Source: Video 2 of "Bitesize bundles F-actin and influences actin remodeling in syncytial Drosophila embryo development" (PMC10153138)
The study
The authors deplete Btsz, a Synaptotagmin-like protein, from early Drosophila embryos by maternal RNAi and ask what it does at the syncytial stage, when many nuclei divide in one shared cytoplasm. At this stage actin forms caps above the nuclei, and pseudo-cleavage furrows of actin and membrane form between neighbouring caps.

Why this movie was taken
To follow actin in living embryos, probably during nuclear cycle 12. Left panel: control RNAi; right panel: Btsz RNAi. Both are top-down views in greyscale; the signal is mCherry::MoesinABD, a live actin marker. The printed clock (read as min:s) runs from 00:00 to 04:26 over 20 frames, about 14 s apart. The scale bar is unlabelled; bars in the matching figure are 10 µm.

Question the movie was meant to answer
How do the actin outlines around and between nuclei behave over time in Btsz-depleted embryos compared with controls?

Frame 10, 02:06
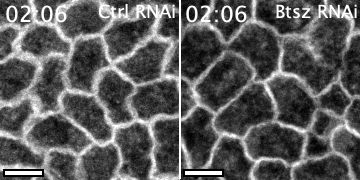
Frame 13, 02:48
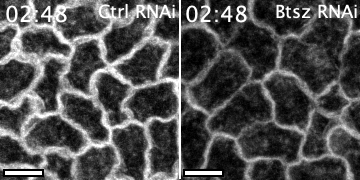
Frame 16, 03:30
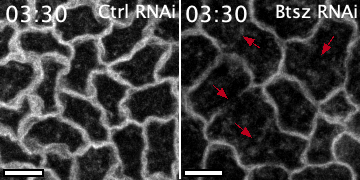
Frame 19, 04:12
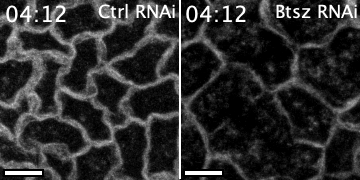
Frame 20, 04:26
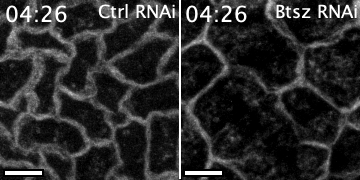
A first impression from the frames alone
Assembled furrows lose actin border by border, while neighbouring furrows in the same cortex persist. Seen: borders that were continuous at 01:24 blur, thin and open from 01:38 onward at several sites and orientations, while borders sharing a junction with them stay continuous. No clear opening reseals by 04:26, and no control border in clear view opens despite strong folding. Inference: depletion exposes a maintenance defect that varies between furrows, not a failure to build them. Something must make particular borders vulnerable: starting actin density, furrow depth, uneven residual Btsz, or furrow history. An untested idea is that vulnerable borders are the newest ones, built between sister nuclei of the preceding division. The main author-marked phenotype is expected; which borders fail is not explained by the background.

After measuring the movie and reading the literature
Some actin walls collapse while their neighbours hold
In one filmed fly embryo lacking Bitesize, four of 33 measured actin walls between dividing nuclei formed and then vanished or faded while most walls touching them stayed, which the authors already report, and this movie cannot say why those four failed.

What cannot be tested comes first. The movie has no nuclei, no preceding division, no membrane marker and no depth information, so why particular borders fail, including the sister-nucleus idea, is untested. The one predictor I could measure, starting actin, gave no significant result.

In the early fly embryo, nuclei dividing in a common cytoplasm are kept apart by transient actin-lined furrows. The first reader saw formed furrows disappear one at a time after Bitesize depletion while connected furrows stayed. I segmented the compartments, followed them through the 20 frames, and scaled each border to the median border of its frame. In the one depleted embryo 4 of 33 borders clearly fail, first dropping below half at frames 13, 13, 14 and 16; three reach the level of empty interior and one fades to about a third. Of nine borders meeting them at a junction, eight stay at 0.76 or more through frame 18; one, poorly tracked, drops. Four other borders with low scores were set aside as unreliable. In the one control embryo 0 of 36 fall below half. General dimming is removed by the scaling. The first border to fail roughens, breaks at one end and leaves a short-lived remnant.

Video 1 gives one further clear case: a border falls from 0.74 to 0.06. In its control I saw no such loss in the well-focused centre, but the automatic score also drops at some curved edge borders there, so that absence is by eye only.

The paper already says this. Unstable furrows form normally, then recede in metaphase; the Figure 2C legend adds that neighbours are then at maximum length, its orthogonal views show loss through depth, and 2D counts missing furrows in 7 control and 10 depleted embryos. The movie's arrows mark the same four sites. Figures 1 and 3 and Figure S2 add context but no test of which furrow fails. 'Maintained poorly rather than not built' is therefore supported, and is the authors' conclusion.

On border choice, three of four failing borders began dimmer than the persisting median and one began brighter (p=0.109; 0.037 with a doubtful fifth, uncorrected). Five of 25 persisting borders began equally dim, and early contrast predicts late rank just as well in the control. Length does not separate them.

Nearest other work describes incomplete actin rings in dynamin mutants and broken or regressing furrows when zygotic transcription is impaired. The observation is sound and already published; what would be new, the rule for which border fails, is unanswered here.

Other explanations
1) Tilt or defocus as main cause, about 5%. For: Btsz furrows are often bent (Fig S2D) and border (11,20) broadens before vanishing. Against: 8 of 9 junction neighbours persist and Fig 2C shows loss through depth; no z-stack of this movie to test directly. 2) Normal end-of-mitosis furrow disassembly reached earlier in the Btsz panel, about 5%; may add to frames 19-20. For: in Video 1 Btsz divides earlier on the clock than control. Against: selective loss within one embryo. Phase cannot be matched without a nuclear marker. 3) Bleaching or display scaling, about 1%: dimming is real but normalised out. 4) Sister-nucleus borders are vulnerable, and 5) uneven residual Btsz: both are causes for the choice of border, both untested.

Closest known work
Nearest: PMC10153138 (opened): same movie and phenomenon, quantified; all that is left is which border fails, and I have no answer to it. PMC4359736 (opened, passages): dynamin shi-ts2 embryos have incomplete metaphase actin rings and rings round more than one DNA mass; read as faulty ingression, not loss after assembly. PMC5786337 (opened, passages): furrows with breaks after alpha-amanitin or in zelda mutants, and slow regression in zelda; general rather than border by border. PMC8149123 (opened, passages): cap dynamics under actin-regulator loss. PMC12839969 (opened, only the abstract passage returned): MIM loss prevents furrow extension, a building defect.

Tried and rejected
Early contrast: p=0.109 (4 failures), 0.037 (5). Frames 1-4 contrast: p=0.125 / 0.051. Weakest-segment contrast: p=0.31 / 0.12. Border length: p=0.21 / 0.22; across all borders length correlates negatively with late contrast in both panels (rho -0.53 control, -0.46 Btsz), so it is not specific to Btsz. Sister test: impossible in the main movie (no division, no nuclei); Video 1 ends before its next-cycle furrows could be scored and its centre dims. Automatic count of failures in Video 1: rejected because edge borders in both panels score low.

